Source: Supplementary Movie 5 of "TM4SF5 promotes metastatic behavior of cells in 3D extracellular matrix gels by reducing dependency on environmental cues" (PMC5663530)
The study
The authors embed human cancer cells with or without TM4SF5 in 3D extracellular matrix gels, film them live, and vary the gel components, soluble factors and inhibitors to test what TM4SF5 and the surroundings do to cell behaviour.

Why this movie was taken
It belongs to the tests of gel composition. It shows SNU449Tp cells (SNU449 hepatocellular carcinoma cells made to express TM4SF5 by retrovirus) embedded as single cells in Matrigel mixed with collagen I. Single panel, transmitted-light DIC, no fluorescent marker. One frame per 30 min for 24 h, at 37°C and 5% CO2; the clock goes from 00:00 to 001:00:00, apparently days:hours:minutes. Scale bar 100 µm. Unsure: the number comes from file order; Supplementary Movie 6 (control SNU449Cp cells without TM4SF5, same gel plus EGF) has the same timing and cannot be ruled out.

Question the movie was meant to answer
How do the shape, movement and arrangement of the cells change, if at all, over 24 h in this mixed gel?

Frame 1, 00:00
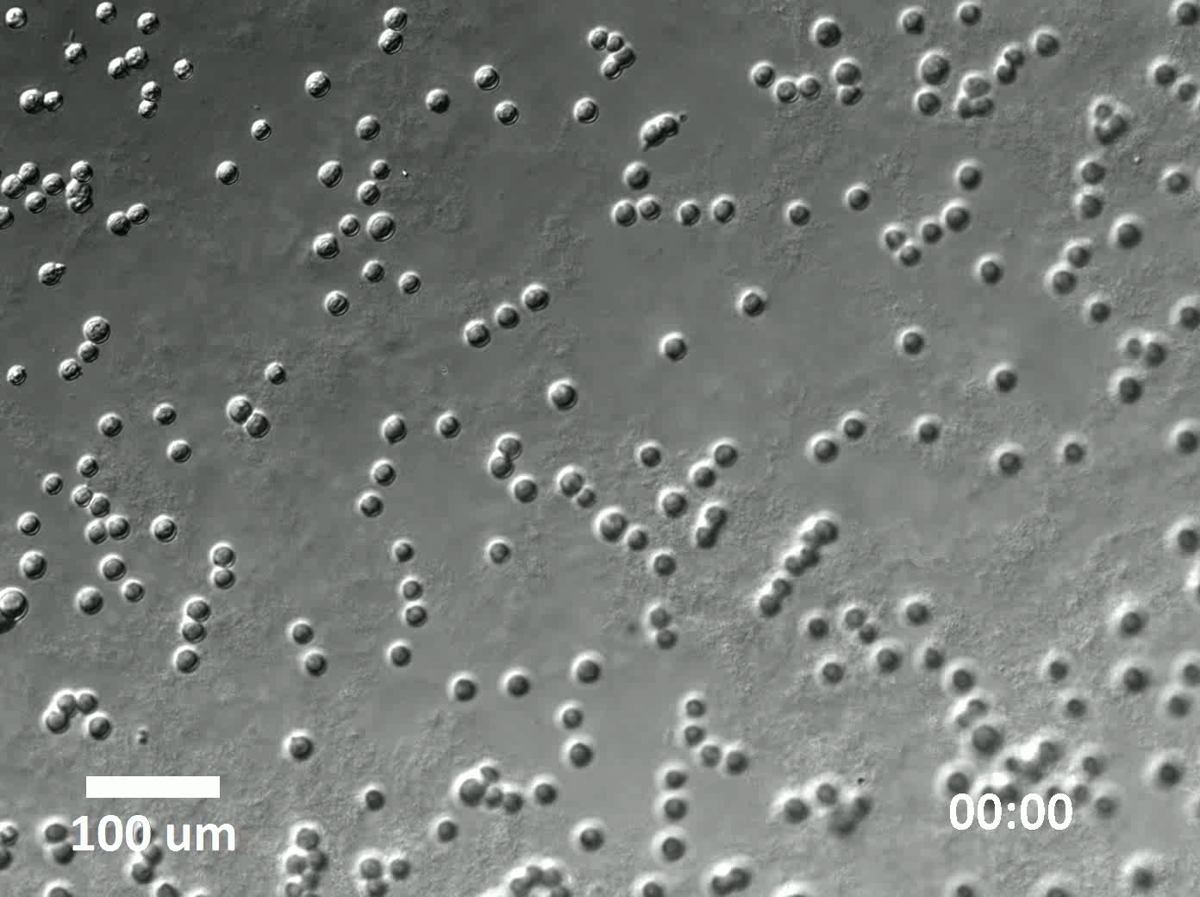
These are human hepatocellular carcinoma cells, described as embedded in a gel that combines two matrices: Matrigel, a basement-membrane extract rich in laminin and collagen IV, and collagen I, the fibrous protein of stroma and fibrotic liver. Cells generally grip such matrices through integrins, which link ligand to actomyosin; actin polymerisation then pushes protrusions out, contraction pulls on fibres, and proteases can open a path. TM4SF5, a four-pass membrane protein related to tetraspanins, is known from other work to bind integrins and the EGF receptor and to engage FAK and c-Src in migration and invasion (PMC8315060). The film asks whether cells in this mixture, probably expressing TM4SF5, stay put, spread, migrate or assemble.

At the start the cells are unpolarised: nearly all are smooth spheres roughly 15–20 µm across, with no clear protrusions, as expected of cells recently detached and embedded, whose cortical tension still outweighs adhesion. Many lie singly, but others already touch in pairs, short rows and small clumps, so later contacts must be judged against this baseline; these probably reflect seeding rather than migration. The matrix between them is patchily granular, perhaps uneven collagen, with no obvious fibre tracks joining cells. Cell sharpness falls off smoothly across the field rather than varying from cell to cell, so most cells probably lie in one gently tilted layer, perhaps settled near a surface, and touching cells are mostly real neighbours.

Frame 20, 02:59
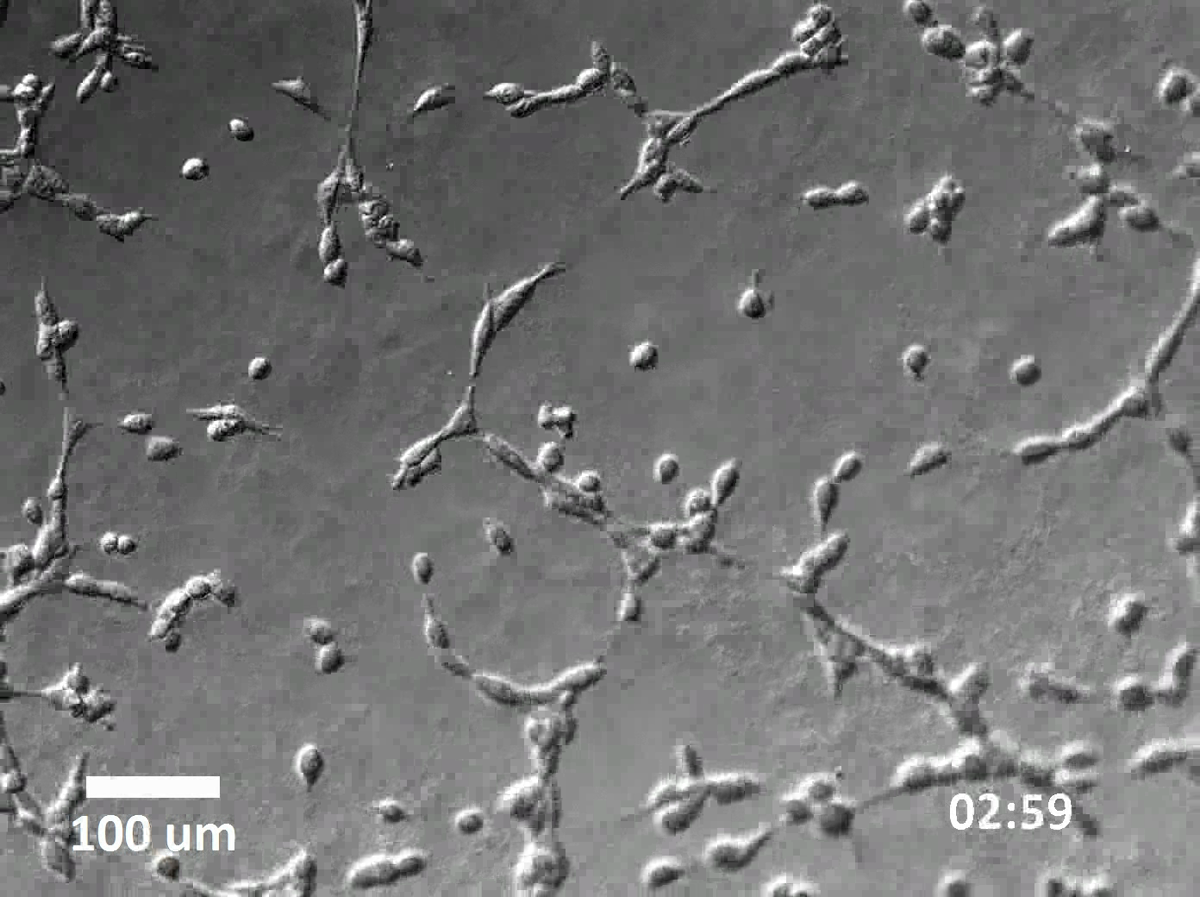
Within three hours the cells have polarised and assembled into branching multicellular cords, so adhesion and protrusion now outweigh the cortical tension that kept them round. In the first hour most stayed spherical while close neighbours drew into tight rows and a few became teardrop-shaped. From about 1.5 h clumps elongated and linked up, and by 2.5–3 h spindle-shaped cells, some with fine tips, bridged gaps, leaving arcs of cells around open matrix.

This is too fast for proliferation; existing cells are being recruited. Isolated cells have barely moved and several remain round, which argues against drift or whole-gel contraction and suggests that nearby cells help trigger the response. Probably, integrin-based actomyosin traction tensions the matrix between neighbours, and cells follow that tension or soluble cues until cell–cell adhesion holds them. The granular matrix looks smoother, perhaps from remodelling, though focus could contribute. TM4SF5's role cannot be judged without the control.

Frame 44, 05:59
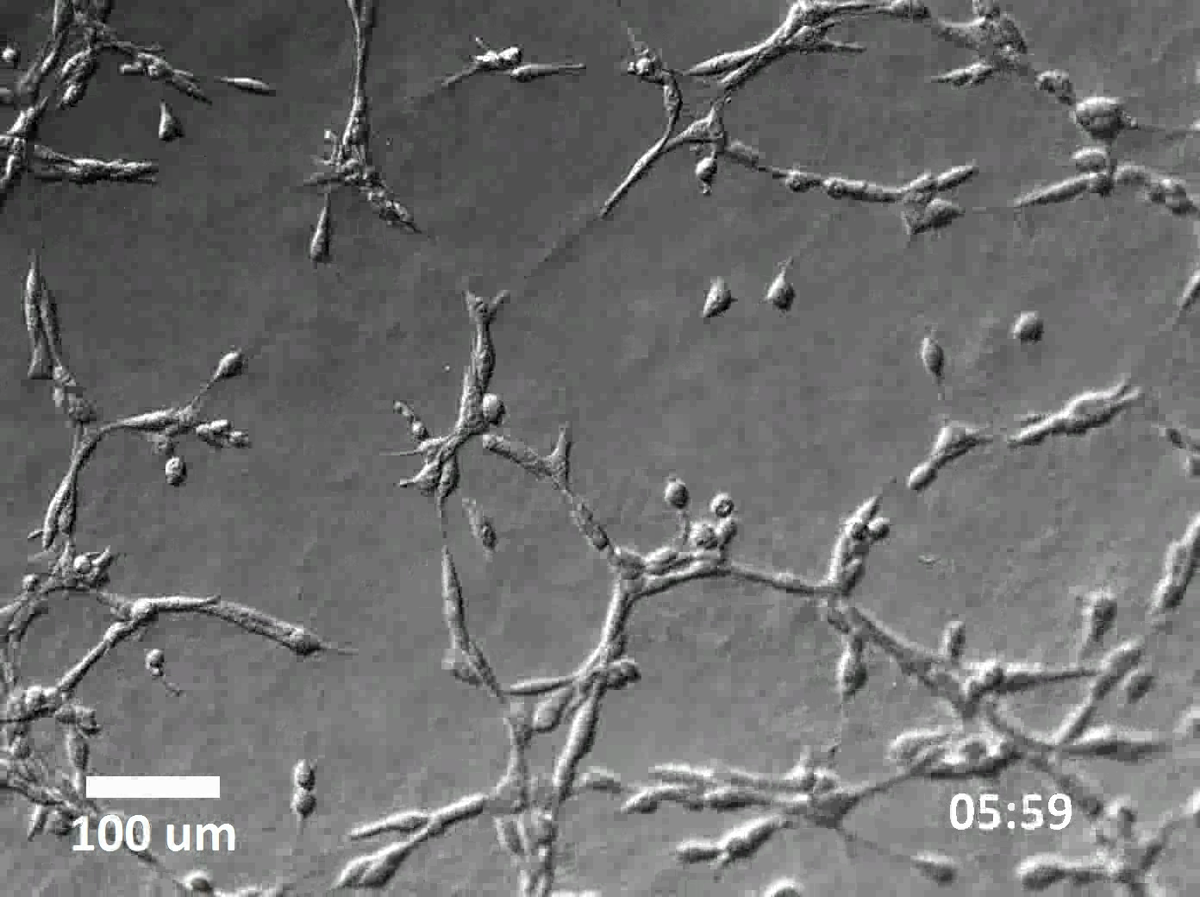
The cells are now turning separate cords into a connected network, mainly by extending and rearranging existing cells. By 03:29 a thin bridge links the central cord to its neighbour. Later, an elongated cell at the free end of the open arc reaches the central junction, closing a loop by 05:59. Links remain provisional: a chain nearly joining two cords at 05:29 has separated again by 05:59, so traction probably competes with still-weak cell–cell adhesion.

A fine, straight strand spans a gap of roughly 65–110 µm between two cord tips, and cells at both ends align with it. It is probably collagen bundled by opposing pulls; in collagen gels such bundles generally form between breast cancer cells lying within about 80 µm of each other (PMC5635002). A bundle could guide cells by contact, though a thin cell process or membrane tether would look similar.

Lone cells are no longer still: one has moved about 50–60 µm toward another since 02:59, and several are teardrop-shaped. Another lone cell becomes a touching pair by 04:59, probably by division, but such events are too few to build this network.

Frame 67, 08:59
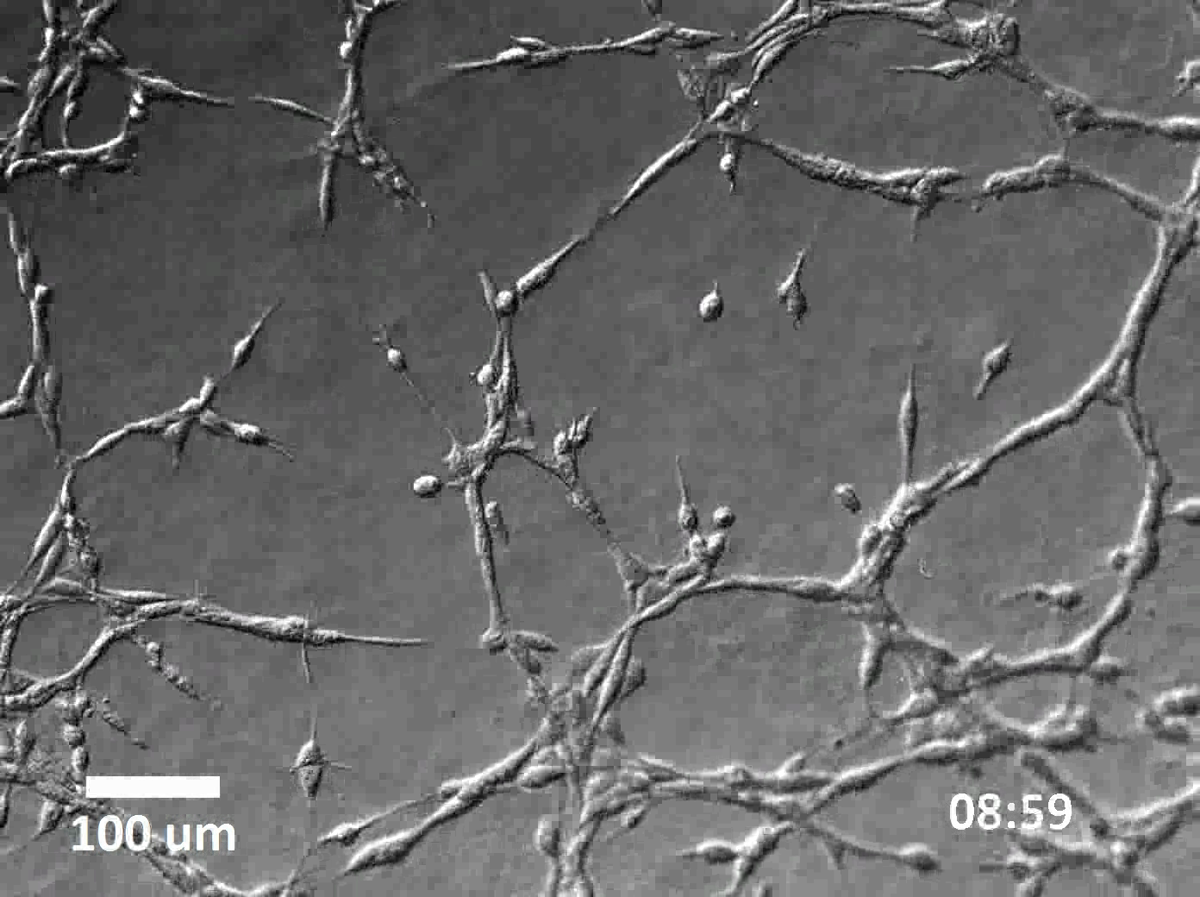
The cells are consolidating the network: gaps close, and chains of separate cells become smoother, continuous cords. By 06:29, elongated cells bridge the breaks along one side of the right-hand loop; its far side fills more slowly, and by about 07:59 cells have also tied it to the upper network, enclosing a large open mesh. As the beaded outlines straighten, actomyosin tension and strengthening cell–cell adhesion are probably packing the cells end to end.

The strand noted earlier now acts as a bridge. Cells have elongated along it within half an hour and occupy most of it by 08:59, which supports guidance along an aligned fibre or thin cell process, without telling them apart. The pair of touching cells below the left cord changes similarly, putting out fine processes, one in line with a thread reaching the cord.

Remodelling continues: an upper cord joined at about 07:00 opens a small gap by 07:59, and the gap persists at 08:59. Enclosed loners elongate yet stay apart, so polarising alone does not ensure recruitment.

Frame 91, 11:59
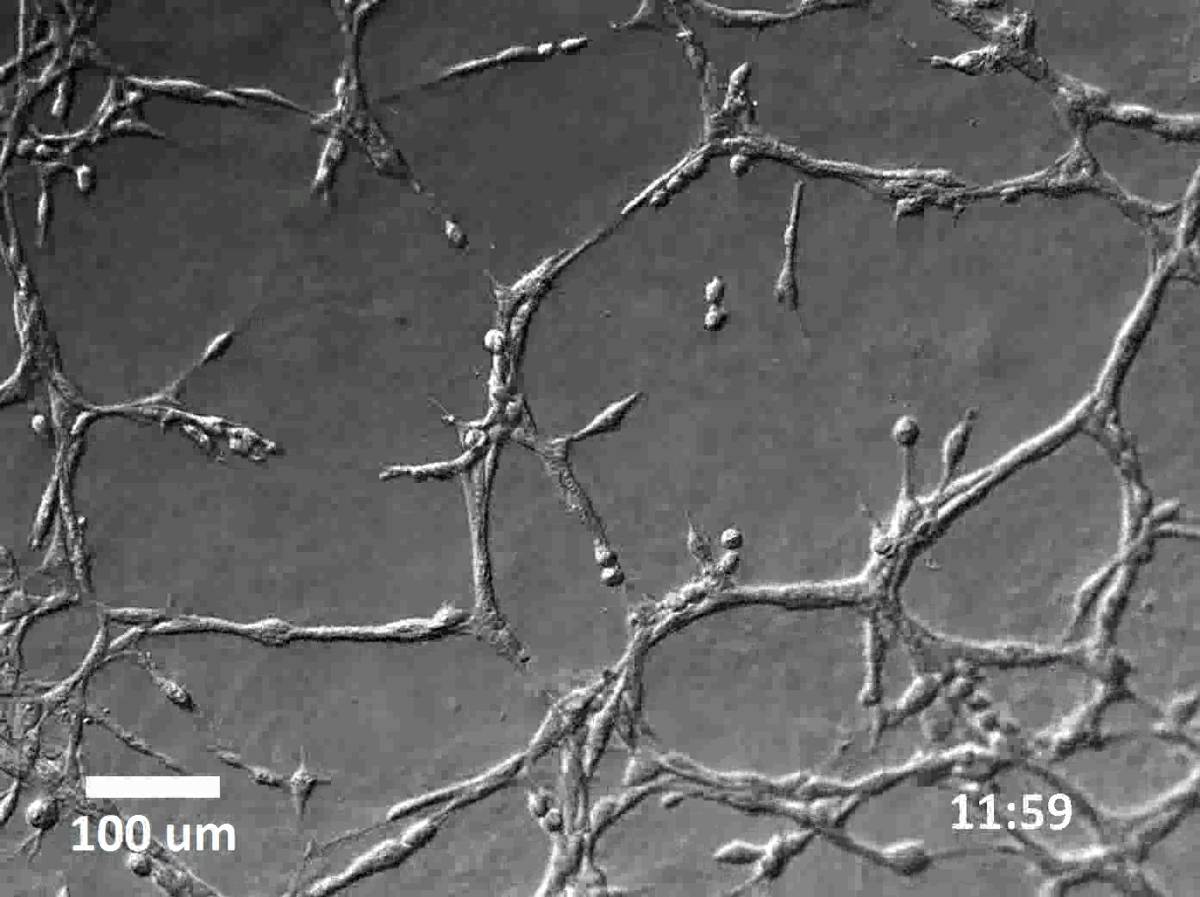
The network is now rewiring: cells thicken and straighten tensed cords while other links give way. The long free cord from the left reaches the lower end of the central vertical strut by about 11:29. That strut's old chain to the lower hub thins and parts over the same period, and the diagonal branch beside it also ends free by 11:59. Probably, contractile cells pull harder along the new connection and overload weakly adherent links, though cells may simply migrate out of them. At the top, a long cord that reached the upper hub until about 10:30 has let go of it by 11:00, while the upper cord's earlier gap closes from 10:29.

Enclosed loners are now recruited. One moves roughly 50 µm to contact a cord by 10:59, another joins the right loop's wall, and a third approaches the central junction in line with its fine thread, which supports guided recruitment. Another loner rounds up and becomes a touching pair by 09:29, probably by division. Rounded cells at broken ends could reflect lost tension or mitosis.

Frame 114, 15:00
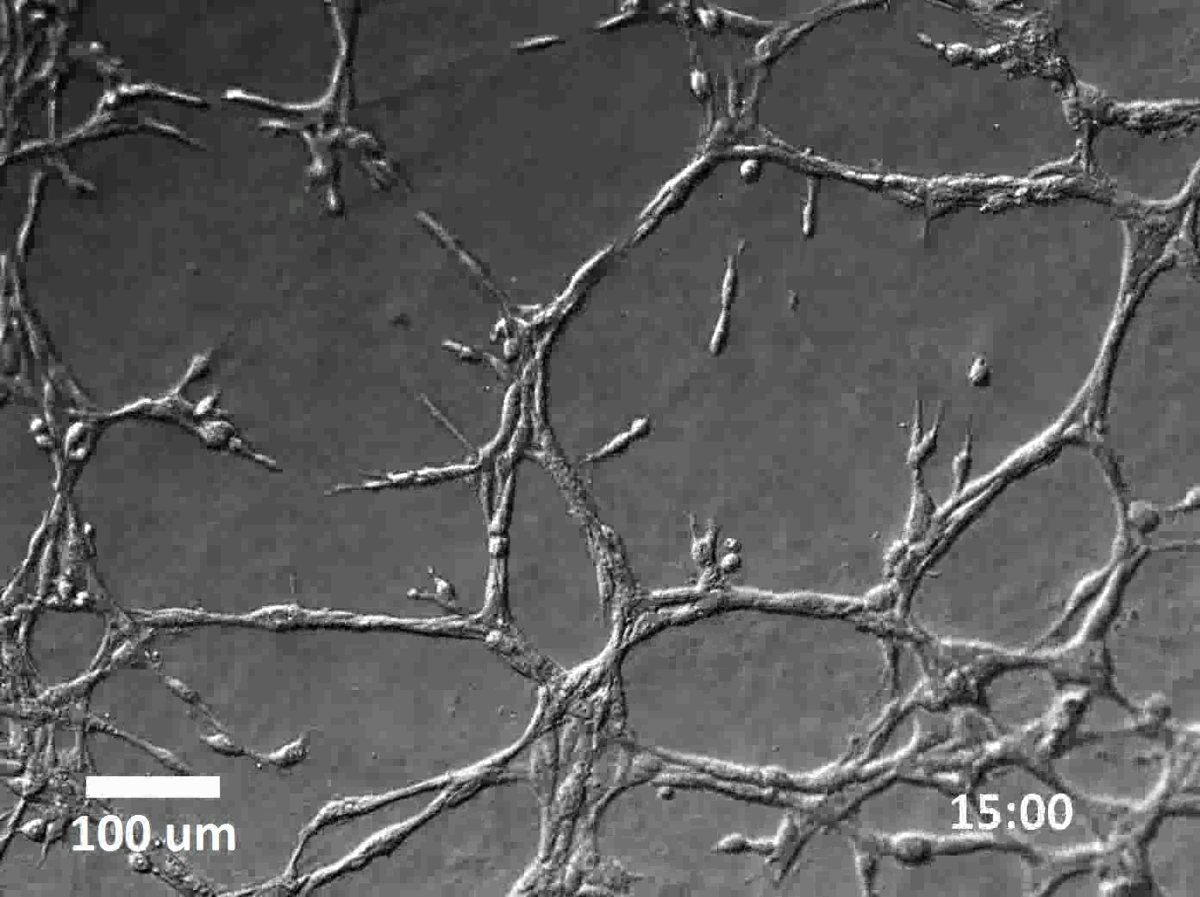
The cells are repairing links that had just failed while others give way, so the network keeps turning over even as its main cords thicken. Cells at the strut's lower end bridge back to the lower hub by about 12:59. The diagonal branch rejoins the central junction by about 13:30, and its rounded end cells merge into the cord. Such quick reconnection suggests that the cells, and probably residual matrix tracks, still guided growth across these gaps. Both links then broaden, and cells beneath the hub fill spaces between parallel cords.

At the upper-left junction, cells fill the diagonal link by about 13:00, but it parts again by 15:00, as does the cord to the left. Unequal contractile pull on weak adhesions is probable, though cells may simply have crawled away.

The round cell on a stalk becomes two by about 12:29, then its products extend processes, favouring mitosis there over lost tension. A loner beneath the upper cord shortens and draws up against it, supporting guided recruitment. The touching pair nearby elongates into a spindle that no cord absorbs, but from about 13:30 a fine thread runs toward it from a cell on a side branch of the diagonal, so it may not be wholly isolated.

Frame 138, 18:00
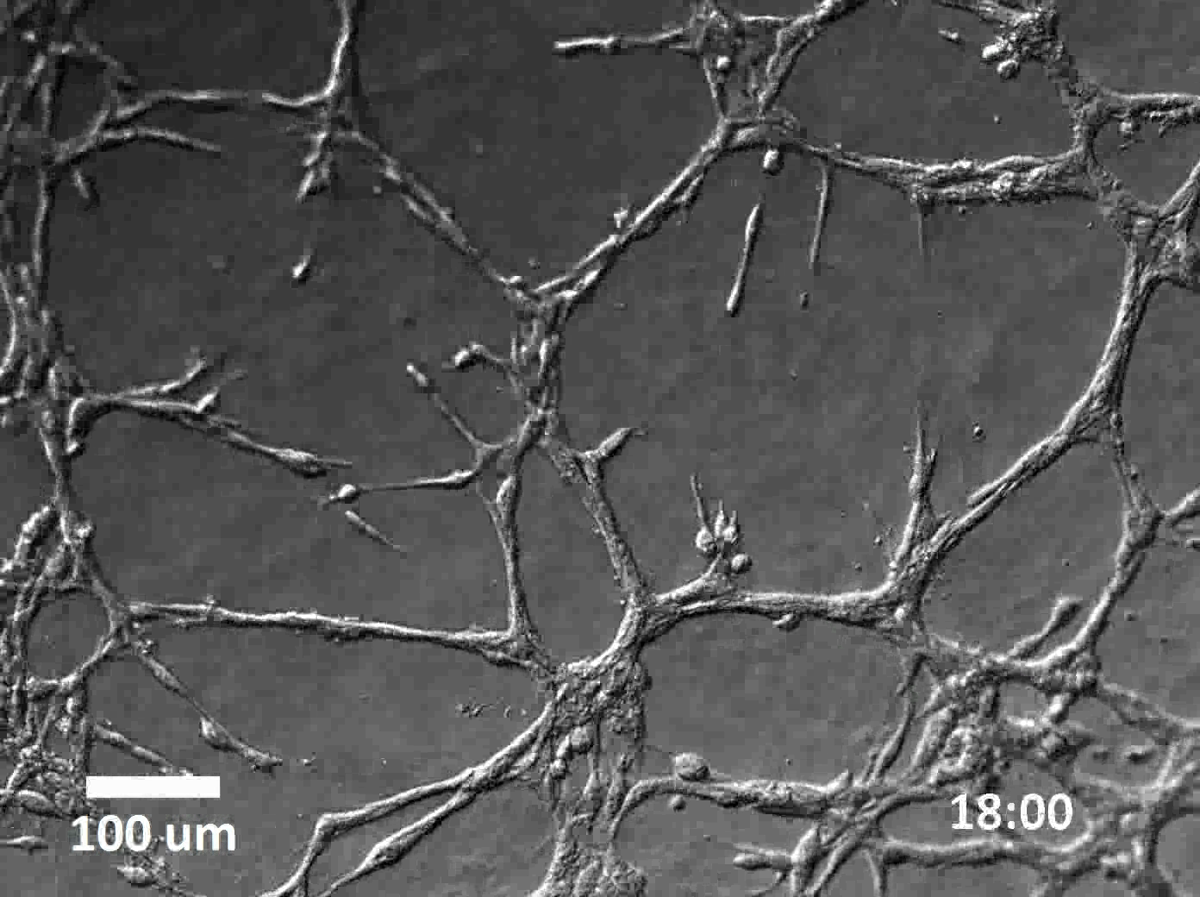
The cells are restoring failed links, absorbing stray cells and pruning side strands, so cords thicken while the network stays dynamic. At the upper-left junction, both broken links are restored and later broader. This repeated repair favours a persistent matrix track or soft guidance between the ends over chance encounters. Another main link fails meanwhile: the right-hand cord lets go of the lower hub's flank by 17:00, keeping only its lower attachment, and by 18:00 the gap holds little more than a thin thread with a rounded cell beside it.

In the large mesh just outside the right loop, a cell that had been riding on a stalk is free and rounded at 15:00. It elongates by 15:30 in line with a thin process from the cord, shortens the gap rapidly and has largely merged by 16:30. Probably it pulled itself along an adhesive process or aligned fibre. By contrast, a side strand in the loop's lower right wall detaches at one end between 17:00 and 17:30, then shortens with a blunt tip, consistent with contractile retraction after weak adhesion fails.

The side-branch cell stretches along its fine thread toward the central spindle at 15:30–16:00, then draws back by 16:30 and leaves the spindle free. Two cells also leave the end of the left horizontal cord; one lies against an opposing branch tip at 17:30 but has not joined it by 18:00, so release from one cord does not ensure capture by another.

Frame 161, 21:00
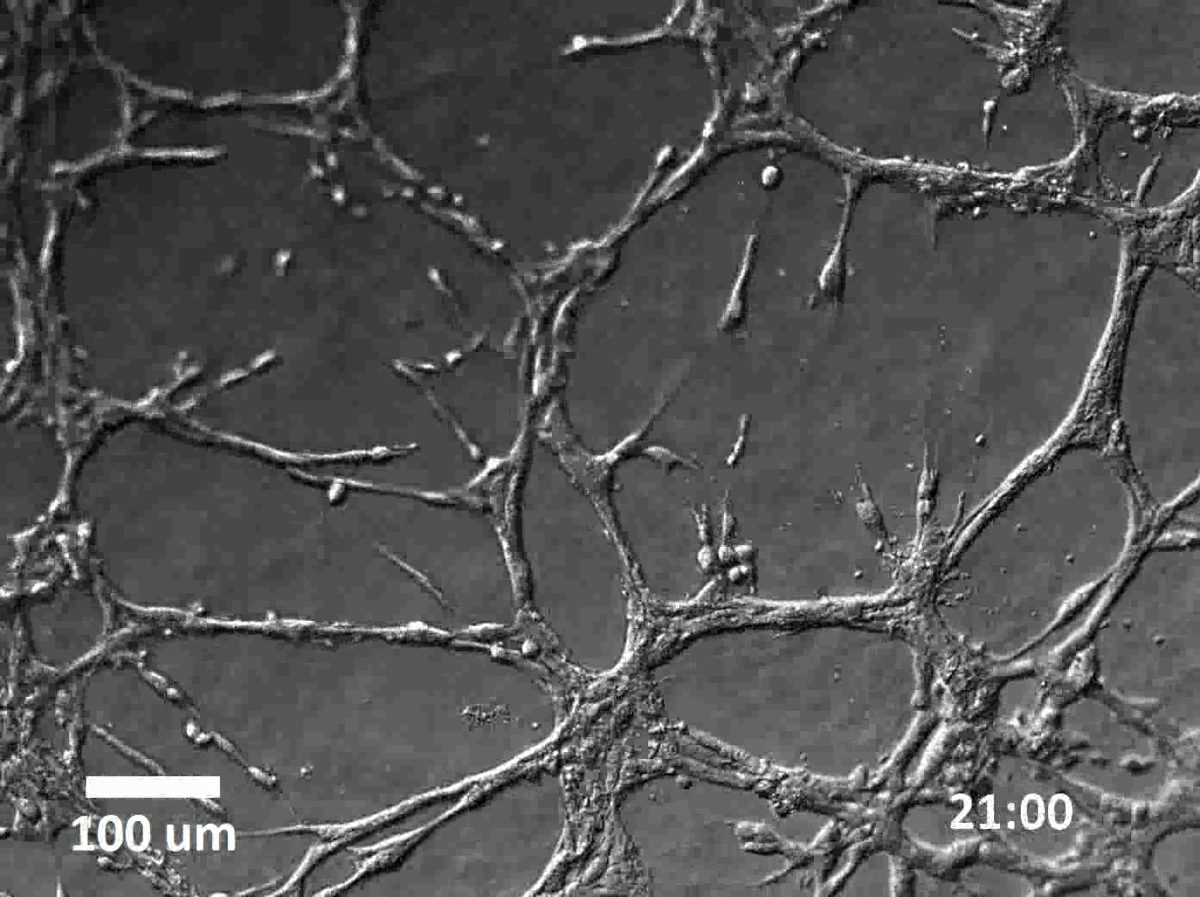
The cells keep the main cords and reinforce key junctions, while weaker links and side branches still turn over. Beside the lower hub, rounded cells enter the gap by 18:30, one flattens across it by 19:00, and a multi-stranded cord then attaches higher on the hub. The left branch and the branch opposing it, still separate at 19:30, meet by about 20:30 and divide the large left mesh.

Near the top, a cell leaves a branch tip by 18:30, and by 20:00–20:30 elongated cells, joined to the branch by a thin process, occupy part of a roughly 250 µm gap. They lie along a faint line that crossed the gap hours earlier, which favours guidance by an existing track over a newly spun thread. By 21:00 they have left the gap, and a rounded cell sits at the branch tip some 50 µm back; probably contraction outran adhesion ahead. Rounded cells bead the upper-left diagonal cord, but a thin strand still spans it, so the repaired link has not clearly failed; softer focus there limits the reading.

One cell exits the stalked cluster, elongates and separates by 21:00, so cells disperse as well as join. Its neighbours stay round for three hours, which mitosis alone cannot easily explain; poor adhesion or cell stress is possible.

